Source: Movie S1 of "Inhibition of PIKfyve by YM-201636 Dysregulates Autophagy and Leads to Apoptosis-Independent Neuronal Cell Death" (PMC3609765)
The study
The authors treat primary mouse hippocampal neurons with YM-201636, a drug that inhibits PIKfyve, the enzyme that makes the lipid PtdIns(3,5)P2, and ask what this does to the neurons and to their internal membrane compartments.

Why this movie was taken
It is the vehicle control for the drug movie; these cells receive only the solvent, DMSO. Neurons were prepared from the hippocampus of embryonic day 18 C57BL/6 mice and grown for 2 days with brain-derived neurotrophic factor in a 24-well plate before imaging. The cultures also contain a small population of glial cells, mostly astrocytes. Single panel, phase contrast, no fluorescent marker. Cells were kept at 37°C in 5% CO2. DMSO was added at 0 min, immediately after frame 1; one image every 10 min over 48 h, with the time in minutes printed top left (0 to 2870 min). No scale bar is given.

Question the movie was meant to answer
How do the cell bodies, neurites and survival of hippocampal neurons behave over two days without the inhibitor, as a baseline for comparison with treated cells?

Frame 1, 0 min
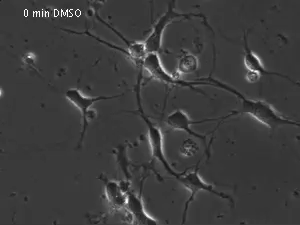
These embryonic hippocampal neurons, two days into culture with BDNF, are building the processes that will become axons and dendrites. Microtubules extend and support each neurite, actin-rich growth cones steer its tip, and the cell body supplies membrane by secretion while endosomes and lysosomes recycle and degrade what is taken back in. PIKfyve acts in that endolysosomal system, making PtdIns(3,5)P2 from PtdIns3P. In other cell types, losing this lipid impairs membrane retrieval and fission, so endolysosomes swell into vacuoles, which phase contrast would show as clear, pale compartments in the cell body. Here the neurons get only DMSO, so the movie tests how they fare with PIKfyve working.

At the start most neurons look healthy: their cell bodies are phase-dark, firmly attached and free of obvious large vacuoles, and they bear two or more tapering, sometimes branched neurites. Several neurites already reach neighbouring cells, forming a sparse network, though contact does not prove synapses, and axons cannot be told from dendrites without a marker. A few rounded, granular bodies without neurites, such as the one below the central neuron, are probably cells that died after dissociation, so some death predates the treatment. Any astrocytes cannot be identified confidently by shape alone.

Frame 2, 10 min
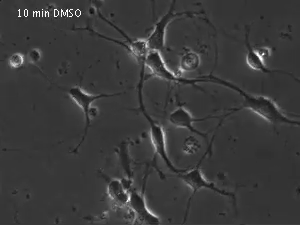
Within ten minutes of solvent addition, the neurons keep their form while their neurite tips go on exploring, a speed that fits actin-driven growth cones and filopodia rather than new microtubule-supported growth along whole shafts. The isolated neuron on the left has shifted and splayed the tip of its lower neurite. The small central neuron now shows a short, dark protrusion on top of its cell body, and the long neurite at upper left has pulled back or thinned at its tip. Between the large right-hand neuron and the lower multipolar one, two processes that were separate now look continuous. One has probably swung or grown onto the other, but phase contrast cannot show whether they adhere.

The rounded cell beside the upper-right neuron has moved around its cell body, and another at far left now lies apart from a darker body. They are loosely attached, so fluid flow during DMSO addition probably moved them. No vacuoles or acute toxicity are visible.

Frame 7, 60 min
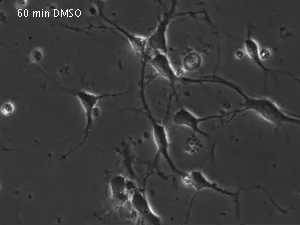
The neurons are remodelling their arbors by adding and withdrawing processes side by side, as expected when growth cones advance where actin, adhesion and microtubules support them and unsupported processes retract. The long upper-left neurite extends outward again, and the isolated left neuron lengthens its lower neurite while its blunt upper-left corner narrows into a thin process. The lower multipolar neuron shows a long, thin extension on its far side by 40 min, too quickly for steady elongation alone, so a faint process may also have settled into focus.

The same neuron loses the process toward the large right-hand neuron, leaving only a faint strand, so the apparent link at 10 min was not stable. Meanwhile the small central neuron's neurite thickens toward that right-hand cell.

Rounded bodies keep drifting and settling, one against the lower neuron from 20 min, so flow during DMSO addition cannot be the whole explanation. Cell bodies still show no obvious large vacuoles.

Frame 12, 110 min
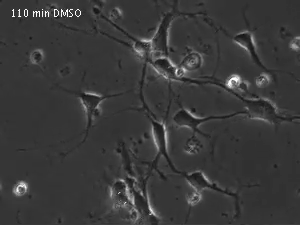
The neurons are now selecting among their exploratory processes, stabilising some and discarding others. The small central neuron begins with a forked, frayed neurite beside the large right-hand neuron. By about 80 min its side strands are largely gone, leaving one straighter shaft that reaches that cell's body. Adhesion at the tip, actomyosin tension and microtubule bundling probably favour the surviving branch, though a synapse cannot be inferred.

The upper-right neuron stays spindle-shaped until 90 min. By 100 min it shows a process toward the upper neuron's branch, and its cell body becomes wedge-shaped and shifts that way. A faint strand was already there at 60 min, so tension along an existing contact probably helped pull the soma over.

The lower multipolar neuron loses most of its long, thin far-side extension between 80 and 90 min, fast enough to suggest detachment and recoil. The isolated left neuron's lower neurite advances until 80 min, then falls back. Neuronal cell bodies remain attached and without obvious large vacuoles, so this turnover looks like ordinary remodelling.

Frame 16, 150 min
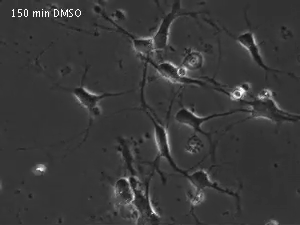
The neurons are still rewiring, and some now redistribute their cell bodies as well as their neurites. The neuron just below the upper cluster pulls its soma away along its main neurite, leaving a thin trailing strand by 150 min, probably through actomyosin tension against uneven adhesions. The isolated left neuron's soma contracts toward its upper processes while its lower neurite thins, suggesting that cytoplasm is withdrawing from that side.

A frayed tip appears near the small central neuron's lower branch at 120 min, and by 130 min a thin strand reaches the large right-hand neuron and persists. This fits rapid growth-cone exploration, though its owner is unclear. Between 140 and 150 min, one long upper-left neurite loses its separate path to the cluster, having either retracted or zippered onto its neighbour.

A rounded body settles on the right-hand neuron without visibly harming it. Neuronal somata still lack obvious large vacuoles.

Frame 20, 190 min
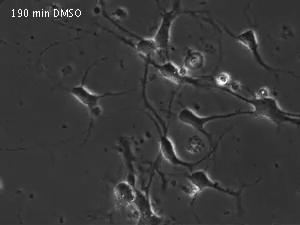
The spindle-shaped neuron between the upper cluster and the lower multipolar neuron is moving its soma along its lower neurite. Its cell body advances mainly between 150 and 170 min, and two long trailing processes converge behind it. This resembles translocation in migrating neurons, where actomyosin and microtubule motors move the nucleus, though pulling by its adhesions could contribute. Its lower neurite lifts away from the multipolar neuron's shoulder and becomes a smooth curve ending in a thin strand, which suggests this cell owns the previously unassigned strand. That strand no longer reaches the large right-hand neuron by 190 min, so the contact was temporary.

Elsewhere, growth continues: the isolated left neuron extends its upper process into a curved, thin tip, and the multipolar neuron gains a side branch near its far end. At upper left, two neurite paths are distinct again, favouring temporary bundling over full retraction earlier. Rounded bodies drift, while neuronal somata remain without obvious large vacuoles.

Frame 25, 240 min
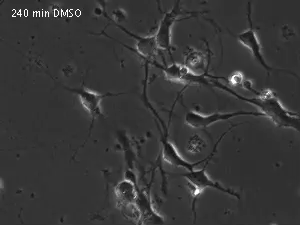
The neurons keep pruning competing branches while others grow, which probably shifts membrane and cytoskeletal material toward the survivors. The small central neuron keeps its lower branch as a broad-based stump until 230 min, then largely withdraws it by 240 min as its neurite toward the large right-hand neuron thickens near the soma. Loss of adhesion and actomyosin contraction could explain so quick a collapse.

The upper-right neuron thins its process toward the upper neuron's branch and strengthens an upward one, so it is shifting weight between the two without giving up the first. The neuron below the upper cluster raises a new side process from about 210 min, which lengthens and persists. The spindle-shaped neuron also extends its curved leading neurite, but the multipolar neuron loses the fork at its far end, including the recently gained branch.

The isolated left neuron withdraws most of its upper process, while its upper-left and lower processes reach further. Its soma broadens with a paler centre, probably its nucleus in a flatter cell. No obvious large vacuoles appear.

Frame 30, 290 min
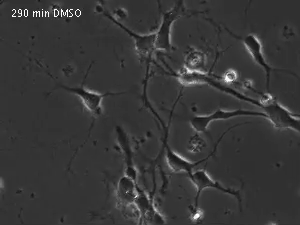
The neurons continue to reposition their somata, with cytoplasm probably following the best-anchored neurite as actomyosin contracts the rear and motors pull the nucleus. The neuron below the upper cluster shows this clearly: between 250 and 280 min its dark bulk slides into the main neurite, which thickens ahead while a tapered process trails behind.

The upper-right neuron also shifts, moving its soma down toward a newly evident branch near the large right-hand neuron, and its upward process thins to a faint strand. Its process toward the upper neuron's branch is distinct again, so that contact has outlasted the upward competitor.

At the centre, the small neuron becomes angular by 250 min, then its neurite bulges near the soma, suggesting cytoplasm redistributing forward. At upper left, the cluster loses one of its two long neurites, whereas the multipolar neuron regains a fork at its far end and the isolated left neuron regrows its upper process. Somata still lack obvious large vacuoles.

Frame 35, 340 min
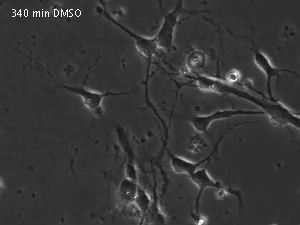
Two neurons are still moving their somata, probably by motor-driven pulling of the nucleus along an anchored leading process while actomyosin contracts the rear. The neuron below the upper cluster moves its bulk further down its main neurite, whose near part thickens as the rear tapers. Its rear stays joined by dark strands to the thin neurite rising from below, suggesting that some contacts hold and are drawn out as the cell leaves.

The upper-right neuron moves little until about 310 min, then shortens and advances toward its own branch point by 340 min, trailing a thin process. Its lower process thickens and reaches the large right-hand neuron, so this branch probably serves as the leading, load-bearing one.

The spindle-shaped neuron also edges forward as its rear narrows. Elsewhere, the small central neuron barely changes and the isolated left neuron mainly reshapes its process tips. The rounded body on the right-hand neuron leaves by 310 min without visible damage beneath it. No obvious large vacuoles appear in the neuronal somata.

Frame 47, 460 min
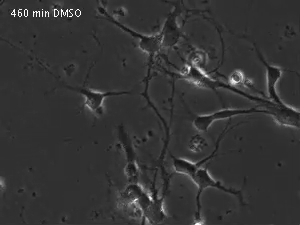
The upper-right neuron completes a soma step and then reinforces its leading process, as expected when motors draw the nucleus toward a firmly anchored branch. Its soma reaches its own branch point by 350 min, becoming triangular and trailing a thin process. From about 420 min its lower process thickens and merges with the outline of the large right-hand neuron, consistent with cytoplasm following the soma.

The neuron below the upper cluster does the opposite and reverses. Its soma stops advancing by about 360 min, then slides back roughly one soma length toward the cluster by 450 min, wedging between the rounded bodies there while the main neurite stays extended. Tension in its trailing processes, or motors pulling the nucleus the other way, could do this, so soma movement here is not committed to one direction. The thin neurite rising beside it straightens by about 380 min, suggesting that a contact slipped and changed the tension.

The spindle-shaped neuron forks its leading neurite by 420 min, and the new branch nears the small central neuron's neurite. The isolated left neuron progressively loses its lower neurite while a thin upper-left process reaches further, another sign of selective outgrowth. Somata show no obvious large vacuoles, although the crowded lower cluster is too reshaped to judge cell by cell.

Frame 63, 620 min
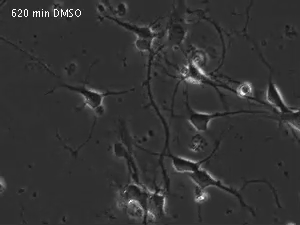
The neurons move between rapid outgrowth, pruning and bursts of soma movement, so their arbors are still plastic after ten hours in solvent. The isolated left neuron regrows the lower neurite it had lost: a faint process lengthens from 490 min, turns sharply and persists. The multipolar neuron sprouts a side branch by 510 min that arcs far outward by 540 min, then slows. This suggests fast growth-cone advance followed by stabilisation, with microtubules probably entering later.

The upper-right neuron holds its place until 590 min, then steps toward the large right-hand neuron by 620 min and trails a thin process, supporting saltatory nuclear pulling. The small central neuron reinforces an upward process while its older neurite thins and its soma becomes triangular, probably by sharing cytoplasm and tension between them. A soma also edges out of the lower cluster.

The spindle-shaped neuron prunes its leading tips. A rounded profile emerging in the upper cluster could be a nucleus or an overlapped soma; elsewhere I see no obvious large vacuoles.

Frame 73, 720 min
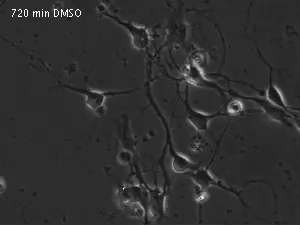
The neurons are still sampling and discarding connections. From 640 to 670 min a thin process, apparently from the large right-hand neuron, runs its tip across open substrate toward the multipolar neuron. The strand spans most of the gap at 700 min but is only a fragment by 720 min. Rapid growth-cone advance followed by failed adhesion would explain this.

At 690 to 700 min the right-hand neuron's margin becomes ragged and bright, then settles into a longer, flatter shape. This probably reflects actin-driven ruffling as adhesions rearrange. A bright rounded body settles on the small central neuron's neurite by 720 min, so how far that neurite still reaches cannot be judged.

The isolated left neuron progressively withdraws its regrown lower neurite, so that process was not stabilised. The multipolar neuron's arched branch also thins. The spindle-shaped neuron against it joins the long neurite from the upper cluster as its soma rounds.

The soma leaving the lower cluster rounds up, perhaps losing adhesion. Pale, rounded areas in several somata are probably nuclei; there are no obvious large vacuoles.

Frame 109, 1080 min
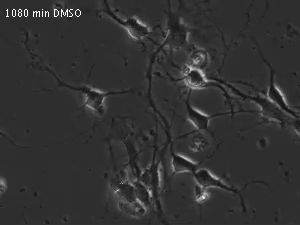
The neurons keep remodelling after eighteen hours in solvent, with some routes outlasting individual branches and new long ones appearing. The small central neuron clearly reaches the large right-hand neuron at 780 min, so that route persists. A curved process between it and the spindle-shaped neuron loses its lower link, hangs from the central soma at 960 min and is largely gone by 1020 min. From about 1020 min a thin neurite from the lower cluster crosses the long neurite and reaches beneath the central soma by 1080 min, a pace that fits growth-cone advance. Another very thin neurite becomes visible from about 1040 min across the open substrate below the isolated left neuron; its owner is unclear.

The neuron atop the long neurite shifts away along its opposite process, while the neurite stays continuous with the neighbouring upper soma. Their earlier continuity was therefore probably contact or overlap. The isolated left neuron shortens its far-reaching upper process and sprouts side branches, while the rounded spindle cell beside the multipolar neuron becomes elongated and angular, suggesting renewed adhesion.

The rounded soma near the lower cluster loses its bright rim between 870 and 880 min, leaves a small granular remnant and is gone by 920 min, probably by death or detachment. Other neuronal somata show no obvious large vacuoles.

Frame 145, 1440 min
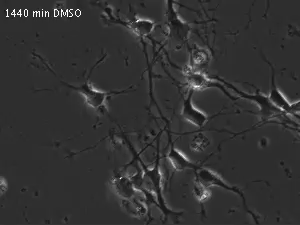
The neurons go on trading one branch for another, and some neurites now run long distances and meet neighbours. The neurite from the lower cluster carries a splayed tip past the small central neuron by 1200 min and meets processes below the large right-hand neuron by about 1330 min. The neuron atop the long neurite regains descending processes that run alongside it by 1380 min, consistent with adhesion-guided bundling.

Beyond the lower cluster, the very thin neurite across the open substrate is still continuous at 1430 min but only a short remnant by 1440 min. That is so fast that fragmentation or peeling off the substrate is likelier than ordinary retraction. Beside it, a new neurite with a splayed growth cone leaves the lower cluster from about 1410 min.

The isolated left neuron lengthens a side branch after 1260 min; its opposite process reaches toward the upper cluster by 1370 min but falls back by 1440 min, so that contact was not stabilised. The multipolar neuron's arched branch extends far at 1120 to 1160 min, loses visible continuity near its base at 1200 min and again from about 1280 min, and remains as a faint arc while the other far-end process lengthens.

In the lower cluster, broad processes thin into straight, crossing neurites, probably under tension. The soma of the neuron below the upper cluster looks paler and grainier, possibly from stress or overlying debris. Other clearly visible somata lack obvious large vacuoles.

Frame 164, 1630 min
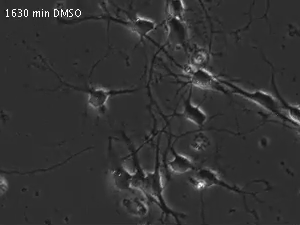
The neurons are aligning along shared tracks, with somata probably drawn along bundled neurites by adhesion and motor-driven nuclear pulling. The large right-hand neuron loses most of its broad lower veil by 1540 min and becomes a smooth spindle along the bundle. Its neighbour, the upper-right neuron, slides further out, trailing a process. The neuron below the upper cluster regains a dark, defined soma bearing fine radiating processes, so its pale, grainy phase was not lasting degeneration.

The neuron atop the long neurite largely loses its descending processes and builds a long opposite one. That process's side branch meets the isolated left neuron's upper process by 1630 min, although a synapse cannot be inferred. The long neurite now curves toward the upper cluster.

The new neurite beyond the lower cluster advances about two soma lengths between 1440 and 1480 min behind a broad growth cone, and its tip leaves view by 1540 min. From about 1560 min its near end loses visible continuity with the cluster, from either detachment or extreme thinning. The multipolar neuron's arched branch regains a visible base by 1490 min, then thickens into a recurved tip by 1630 min as a further side branch appears. No obvious large vacuoles appear.

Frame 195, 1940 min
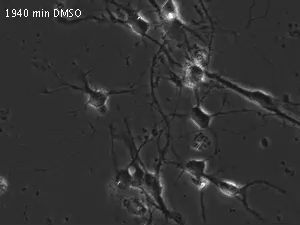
The neurons continue to translocate, but one neurite now appears to degenerate. The multipolar neuron moves its soma into its far process mainly between 1680 and 1730 min, leaving the bright rounded body behind while the fork ahead persists. This fits motor-driven nuclear pulling along an anchored process. Its neighbour, the spindle cell, stretches after it, then withdraws most of its rear neurite by 1940 min, leaving short thin processes. The small central neuron establishes an outward process by about 1780 min and keeps it as its opposite neurite thins.

The thin neurite beyond the lower cluster, unbroken at 1910 min, is reduced to short fragments by 1920 min. Because its near end had already lost visible continuity, it may have been severed from its soma. Severed axons in zebrafish can likewise stay intact through a lag, then fragment within minutes (PMC3780720). Peeling off the substrate is the main alternative.

Bright granular material gathers around the still dark soma of the neuron below the upper cluster, which loses many fine processes; stress or overlying debris could explain this. From about 1800 min an upper-cluster soma pales to a flat, faint outline as a bright, rounded neighbour crowds in from above, so flattening and overlap are more likely than death. A pale oval among the lower somata may be a gap or a vacuole; other clearly visible somata lack large vacuoles.

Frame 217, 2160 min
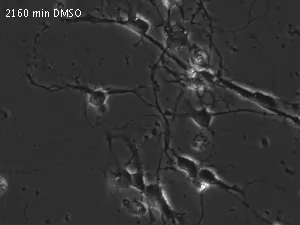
The neurons reverse some earlier movements and reinforce shared neurite routes, again showing that soma translocation is not committed to one direction. The multipolar neuron returns its soma to its neighbour mostly by 1980 min, while its far process stays extended. Motors pulling the nucleus the other way, or tension along that anchored process, could explain such a quick return. The neighbour spreads a ragged, probably actin-rich veil, which narrows by 2160 min as the long neurite's splayed end comes to meet it.

The isolated left neuron sends a right-hand branch to the long neurite. Its upper-left process advances toward the upper-left neuron from about 2110 min, the tip moving away frame by frame, which shows that the left neuron owns it. By 2160 min its stalk has thinned or broken, and the outer part lies as an arc against the neuron's lower process.

A dark soma remains within the bright granular material above the central neuron, so overlying debris is likelier than degeneration there. The faded upper-cluster soma is dark again by about 1960 to 2000 min, but from 1980 min a few small bright bodies lie on or in it and shift between frames; they could be vesicles, engulfed material or debris. The pale oval among the lower somata opens into the space between cells, favouring a gap over a vacuole.

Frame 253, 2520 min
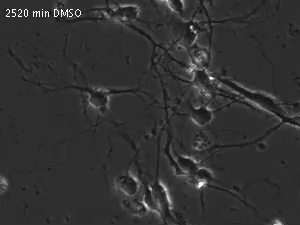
The neurons are still making new long-range routes 42 hours into solvent, while weaker ones are withdrawn. A process leaves the bundle near the large right-hand neuron by about 2200 min, advances steadily across open substrate, reaches the multipolar neuron and its neighbour by 2340 min, then thickens and persists. This fits growth-cone advance followed by microtubule and membrane delivery, though its owner is uncertain. The small central neuron loses its outward process from about 2340 min and its soma rounds, as expected when tension on one side is released.

The long neurite's thick end advances along the neighbour's soma and splays into a foot by 2520 min, so it is probably a growth cone on that neurite. The isolated left neuron loses its arc toward the upper-left neuron, redirecting that side's growth outward and branching. An upper-cluster neuron extends a long lateral process from about 2400 min.

One lower-cluster soma draws apart from its neighbours by 2520 min and becomes oval with a bright rim, perhaps losing adhesion. The flat upper-cluster soma carries one to several small, round, bright bodies that change place and number between frames, so they may be vesicles, vacuoles or debris. Other clearly visible somata show no obvious large vacuoles.

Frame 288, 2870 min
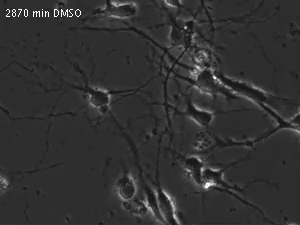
The neurons end two days in solvent still exchanging contacts, with most visible somata attached and their network intact. The long neurite keeps its foot along the multipolar cell's neighbour until about 2750 min, then loses it to a few frayed strands by 2870 min. Weakened adhesion followed by actomyosin retraction would fit, and the neighbour's soma remains behind, supporting the view that the foot belonged to the neurite.

The small central neuron stretches from rounded to angular after about 2800 min, suggesting renewed tension through its processes. The multipolar neuron becomes angular too. The route from the right-hand bundle branches toward these cells by 2700 min, and its main shaft thickens. Below the isolated left neuron, a thin process appears by 2640 min and persists, perhaps from a cell outside view.

The lower-cluster soma that drew apart stays oval and bright-rimmed with a granular cap, so it may be stressed or loosely attached. The flat upper-cluster soma still holds a few small bright bodies that move between frames. Other clearly visible somata lack obvious large vacuoles, and their pale ovals are probably nuclei. The baseline is therefore continual remodelling with limited degeneration, not widespread vacuolation or death.

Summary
Young hippocampal neurons wire themselves by trial and selection. Actin-driven growth cones explore, while adhesion, tension and microtubules probably decide which processes last. Membrane supply and retrieval, including PIKfyve's endolysosomal step, should support this turnover, though phase contrast shows none of it directly.

In DMSO, neurites advanced and withdrew from the first 10 min. The small central neuron pruned a forked neurite into one shaft by about 80 min and lost its lower branch by 240 min. Somata moved in bursts: the spindle-shaped neuron at 150 to 170 min, the upper-right neuron by 350 min and again at 590 to 620 min, and the multipolar neuron at 1680 to 1730 min. The neuron below the upper cluster slid forward until about 360 min and back by 450 min, and the multipolar neuron largely returned by 1980 min.

From about 1330 min, neurites increasingly shared long routes. Beyond the lower cluster, two thin neurites were lost abruptly, one between 1430 and 1440 min and one between 1910 and 1920 min, yet a new route left the right-hand bundle by 2200 min, crossed by 2340 min and thickened. At 2870 min most visible neurons remained attached within a more extensively branched, still changing network.

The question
The movie answers this partly. Without inhibitor, most visible somata stay attached, free of obvious large vacuoles, and keep extending, pruning and reconnecting neurites for two days, as frames at 0, 190, 460, 1630 and 2870 min show. Solvent therefore causes no evident widespread vacuolation or death. In the companion drug movie, by contrast, bright vacuoles appear in one flat cell by 120 min and crowd clustered somata by 1440 min, which handling alone would not explain.

The baseline is not spotless. From about 1980 min one flat upper-cluster soma carries a few small bright bodies that shift between frames and could be vesicles, vacuoles or debris. One lower-cluster soma draws apart and becomes bright-rimmed by 2520 min. Survival cannot be counted: cells move out of view, a rounded soma near the lower cluster vanished by 920 min, and a granular body there at 1630 and 2870 min may be a dying cell. Small vacuoles, cell identity and PIKfyve activity are unresolved, and one field gives no statistics.

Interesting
Somata translocate in bursts and can reverse, as the neuron below the upper cluster did between 290 and 450 min and the multipolar neuron did between 1680 and 1980 min. Migrating neurons move in such steps, driven by actomyosin and dynein (PMC7490296), so migration-like nuclear pulling may persist after plating. I am confident of the movement, but not the motor. Imaging labelled nuclei and centrosomes while inhibiting dynein or myosin II would test this.

The neurite beyond the lower cluster went from continuous to fragments within 10 min, hours after its near end lost visible continuity, while most of the network survived. Loss of its connection to a soma could have triggered a Wallerian-like programme, or it may have peeled off the substrate. I am fairly sure of the sudden loss and unsure of its cause. Laser-cutting single neurites with and without SARM1, and tracking sparsely labelled cells, would test it.

The granular body below the central neuron, probably dead at the start, persists to 2870 min, and a process lies beside it at the end. Corpse clearance may be slow where phagocytic glia are scarce. I am fairly sure it persists, but not why. Viability and phosphatidylserine labels, followed by adding microglia, would test this.

